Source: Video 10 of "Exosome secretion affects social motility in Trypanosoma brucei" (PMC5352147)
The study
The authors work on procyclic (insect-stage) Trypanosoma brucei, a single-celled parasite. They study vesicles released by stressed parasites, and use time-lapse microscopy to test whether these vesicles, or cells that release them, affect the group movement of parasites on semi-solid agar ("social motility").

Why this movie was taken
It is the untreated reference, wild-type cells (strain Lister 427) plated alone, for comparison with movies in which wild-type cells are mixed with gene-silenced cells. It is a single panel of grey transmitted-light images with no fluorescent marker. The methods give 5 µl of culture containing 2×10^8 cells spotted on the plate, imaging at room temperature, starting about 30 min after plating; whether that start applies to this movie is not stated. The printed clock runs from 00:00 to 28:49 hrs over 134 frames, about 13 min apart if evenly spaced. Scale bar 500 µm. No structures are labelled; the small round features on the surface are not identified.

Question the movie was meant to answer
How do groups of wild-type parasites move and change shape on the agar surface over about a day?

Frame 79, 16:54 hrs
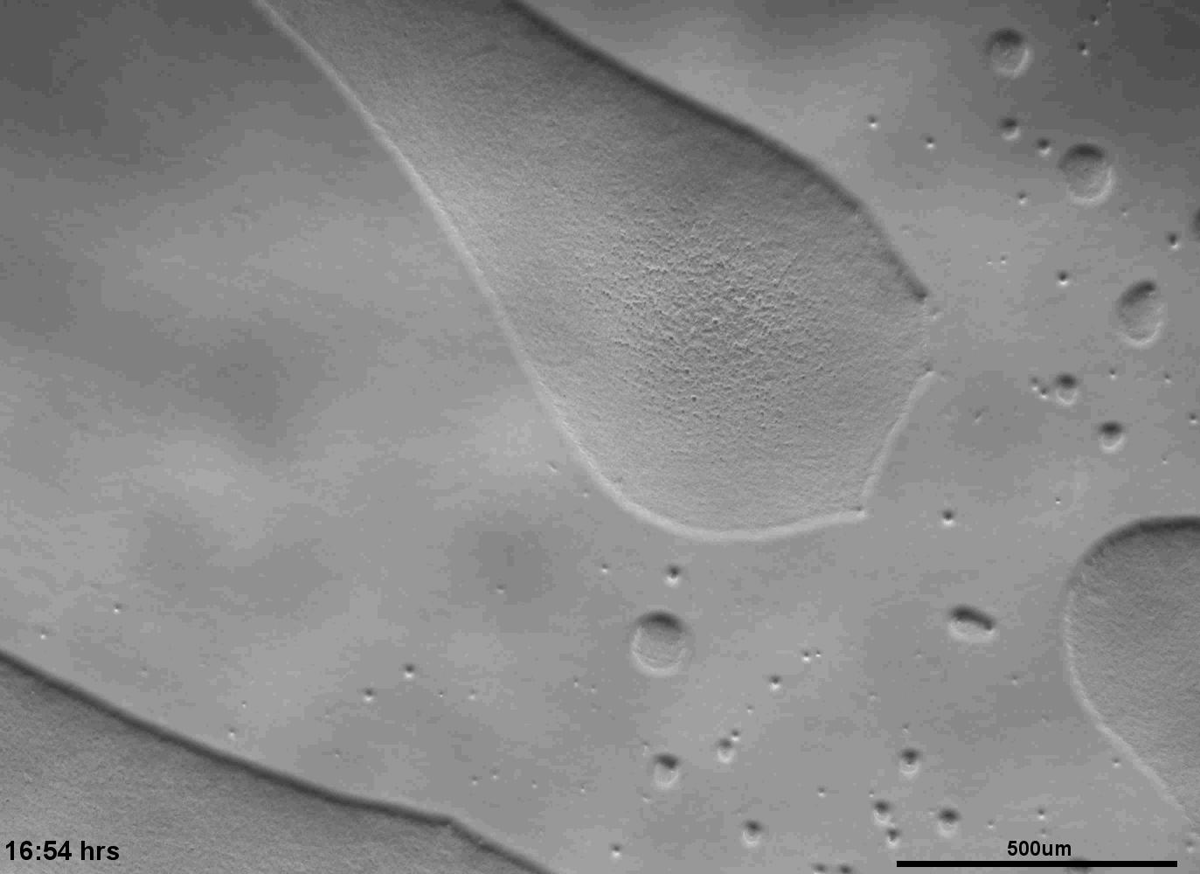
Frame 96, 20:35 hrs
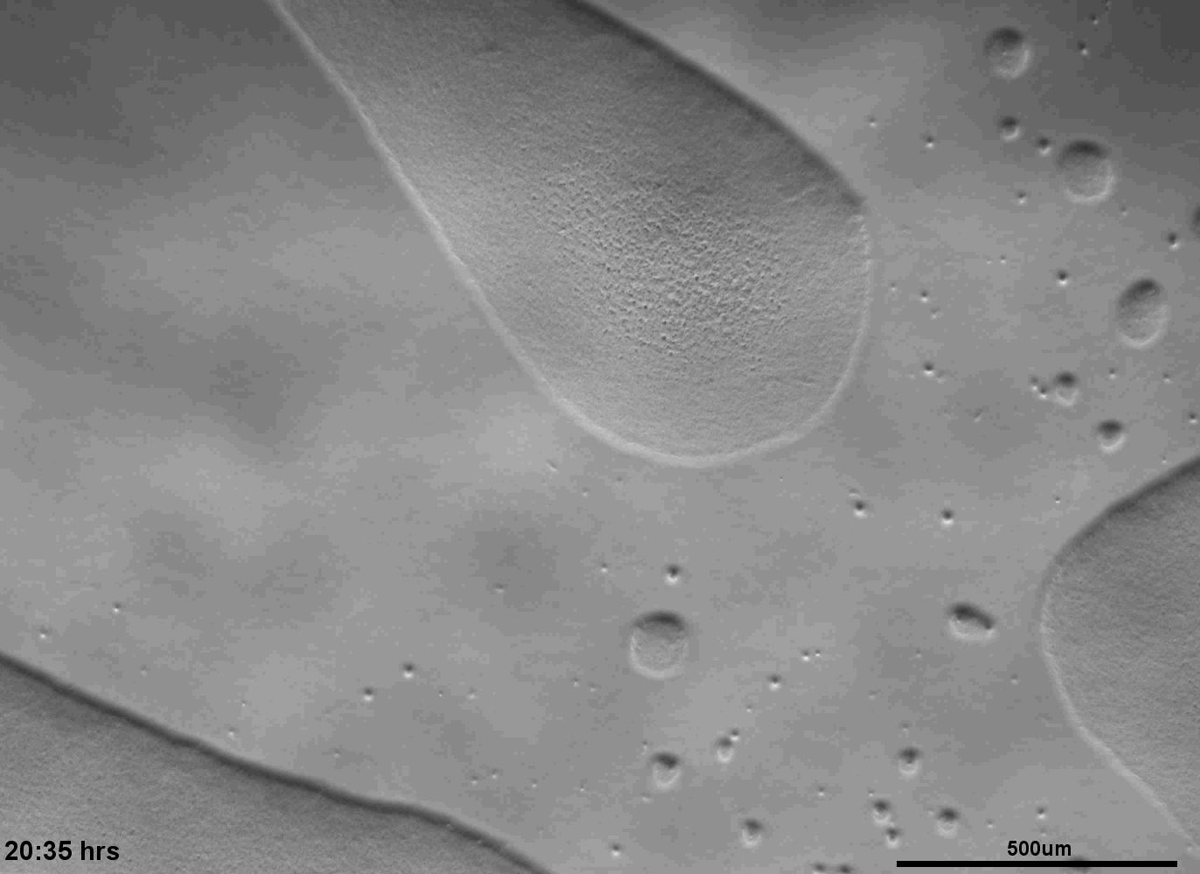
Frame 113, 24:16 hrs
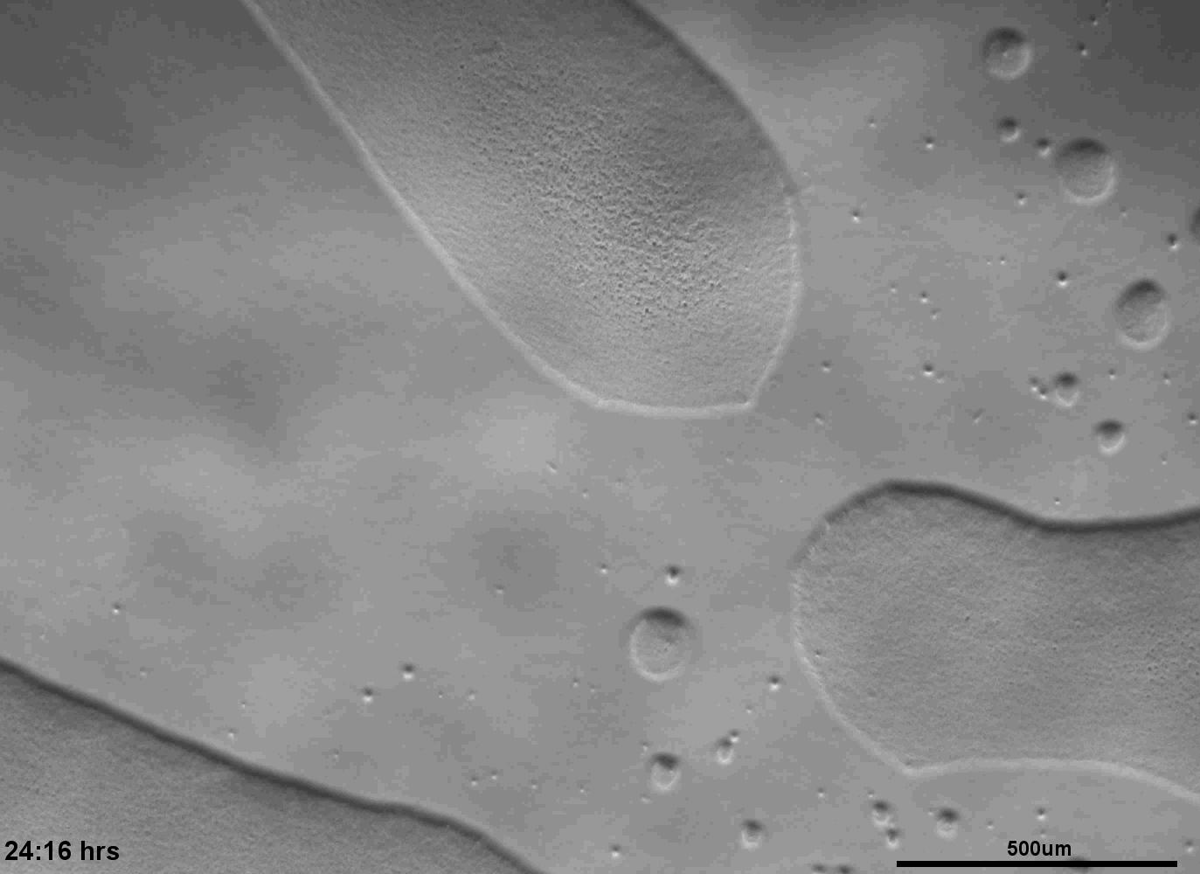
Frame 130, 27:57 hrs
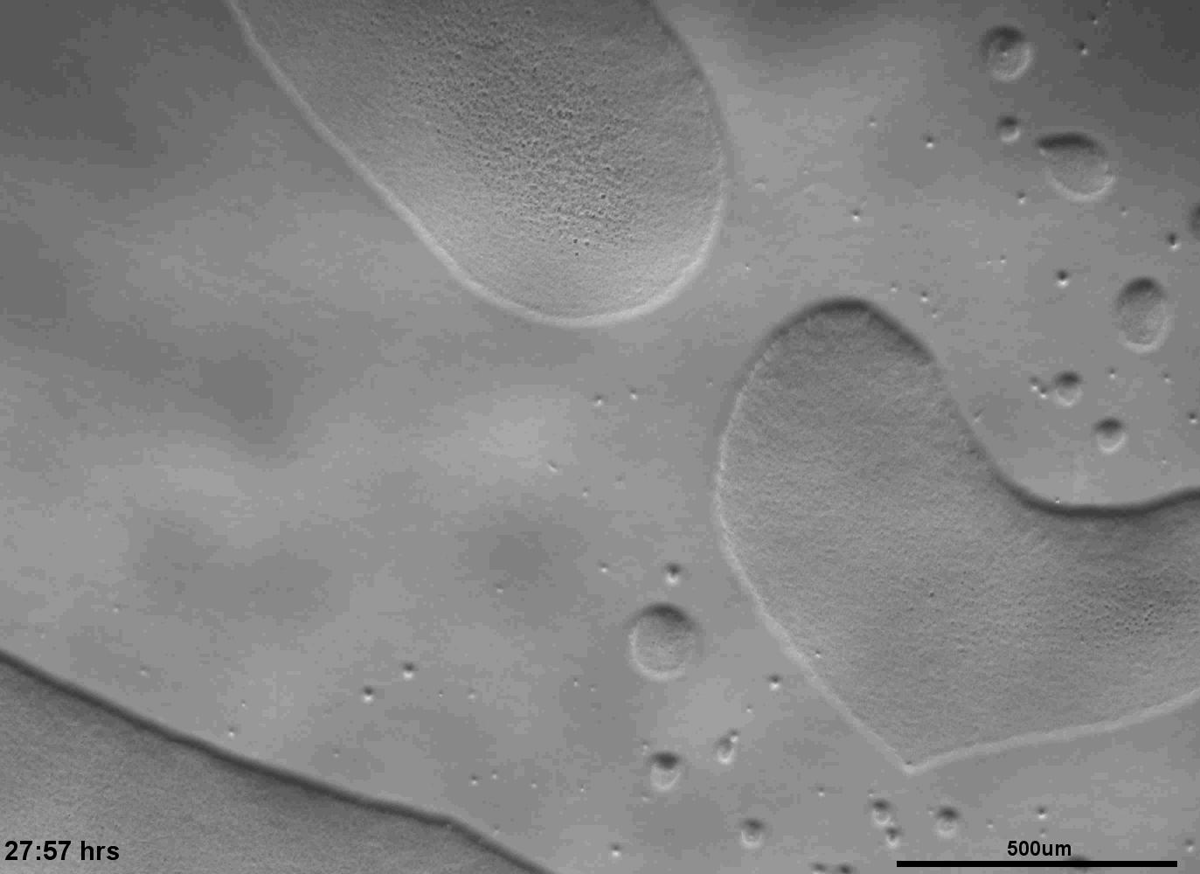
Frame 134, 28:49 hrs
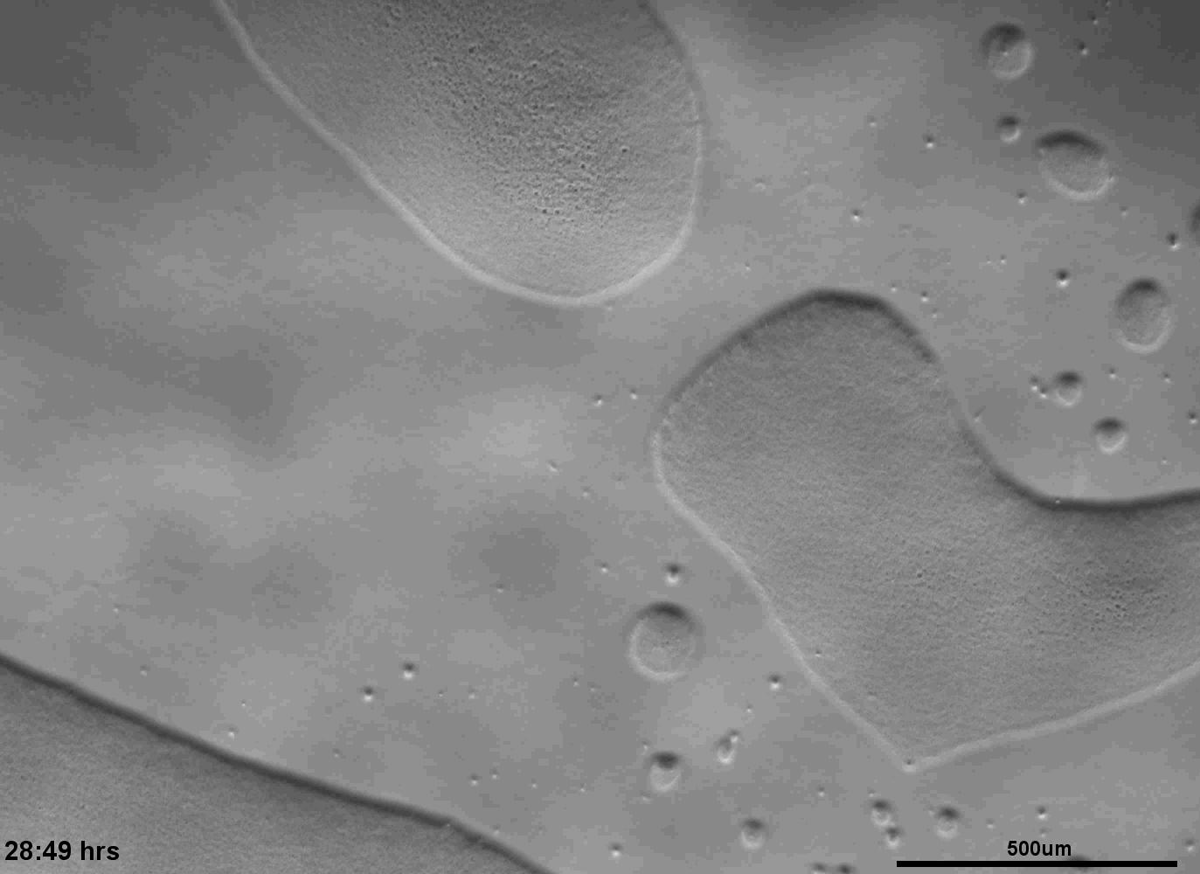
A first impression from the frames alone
A feature exposed by one community's departing tail later pins a different community. Seen: when the larger community frees its tail (about 10:24-10:37), small features are left on the agar and stay in place. By about 23:50 the newcomers' sharp rear corner lies on one of them, within about 15-20 µm by eye. It stays there to 28:49 while the adjoining flank draws in and the lobe turns. The notes call this corner pinned but do not link it to the tail site. Inference: residue or a bead left by one group, or a fixed agar defect, gives the surface a memory lasting over 13 h that shapes how the next group bends. If the feature were only a mobile liquid bead, it should have fused with the newcomers and vanished, as other beads did, so solid material or a defect is more likely.

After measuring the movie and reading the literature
One surface speck snags two parasite lobes
In one movie, one fixed speck on the agar held the shrinking tail of a trypanosome community, stayed behind under a bead for about 12 hours, and then sat at the fixed rear corner of another lobe, at the same place to within about 2 µm.

What fails comes first. I could not show that corners in general form on specks. My automatic count looked strong (8 of 15), but a bead pasted on a smooth edge creates a false corner in 28 of 30 trials. A bead-blind version found no enrichment (2 of 8, p = 0.21) and missed the known corner, so it settles nothing. Receding edges pass features no more slowly than control points, and of three features the newcomers' edge withdrew to or past, two were released. The claim is therefore about one speck.

For that speck the pixels are clear. Trypanosome communities on agar are broad, shallow groups with a smooth rim. At 09:58-10:11 the larger community's tail has narrowed to a point on a small dark dot. By 10:24 the tail has let go and a bead covers the dot. The bead stays fixed for about 12 hours. At 22:32 the newcomers' edge reaches it; the wide bead disappears into their film and a small dot remains. Their edge is at first rounded and lies beyond or at the dot. From 23:24 to the end at 28:49 the dot is at the vertex of a sharp corner while the adjoining flank swings. After registration the dot is 2.3 µm from where it held the first tail.

Single specks also catch an edge in two of the three other movies opened, one event each: in S5 a speck seen on bare agar from the first frame becomes a corner when the front arrives, and in S11 a retracted tip rests on a dot. Re-use of a site could not be tested there.

The likeliest cause is pinning of a withdrawing liquid edge on a particle or pit. This is inferred; the movie has no height, force or chemical information. The idea that something other than liquid persists is supported, but not by the argument given: the bead did fuse, and its core did not. Whether the first community made the mark is open. The dot is not visible under the film until about 07:50-09:00, though two neighbouring specks are; deposition and unmasking by thinning both fit. The newcomers enter from off screen, so their being a separate community is also unproven.

The source paper does not mention the event; Fig 12Ca prints the end state without comment, and Figs 10 and 11 are whole-plate views. The nearest paper opened, a model of these colonies, names agarose defects as an untested influence. What is added is one recorded case. It is of modest interest, chiefly as a caution that a single speck can set a bend in a lobe.

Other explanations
(a) Speck deposited or concentrated by the first community (inherited mark): about 0.25, a question of origin and compatible with pinning. For: not detected in frames 1-36 though two control specks were. Against: thinning of the film could unmask it, several other exposed features also became visible only late, and S5 shows that a speck on ground not yet covered in the movie can pin.
(b) Chance meeting of a corner formed for other reasons with the speck: about 0.1. About 7-11% of edge points lie within 15 px of a feature and there is only one event. Against: dot at the vertex in all 26 frames and the tail tip on the same dot.
(c) Drift, splice or display artefact: less than 0.02. Segmentation artefact affects my anchor statistics but not the corner seen directly in the pixels.
(d) Cells actively responding to residue: about 0.05; no marker to test it.
(e) Mobile bead without a core: less than 0.05; a fixed dot remained after fusion.

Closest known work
Nearest opened: PMC13489481 (passages), an agent-based model of T. brucei social motility. Same: colony edge as a fluid boundary held together by surface tension; states that agarose invariably contains small defects that could locally change resistance, and proposes testing this. Differs: substrate is homogeneous in the model and no pinning is observed. Left as new: one recorded example of a single speck holding two lobes 13 h apart.
PMC2813273 (keywords), PMC7987620 (keywords), PMC11653114 (keywords): T. brucei group motility; no match in the body for surface tension or for the pinning, debris or trail words searched in each.
PMC4616241 (abstract only, not opened): surface tension restrains Bacillus swarms; no point anchors in the abstract.
PMC5659653 (abstract only, not opened): names contact-line pinning by surface defects in liquids.
Pinning and hysteresis at defects are established wetting physics (established knowledge).

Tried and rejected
Drift and duplicates: excluded. General slowing at features: none. Enrichment of corners at features: first count failed its pasted-bead control and is withdrawn; bead-blind repeat found none but lost its positive control, so the question is undecided. Speck in frames 1-36: not found, control specks found. Line-fit corner positions scatter by 10-20 px and some fits failed, so the dot position is used. Re-use rate: only three features were uncovered again by the newcomers, two released. Not possible here: high magnification of the site, or identifying the newcomers as a separate community, since they enter from off screen.

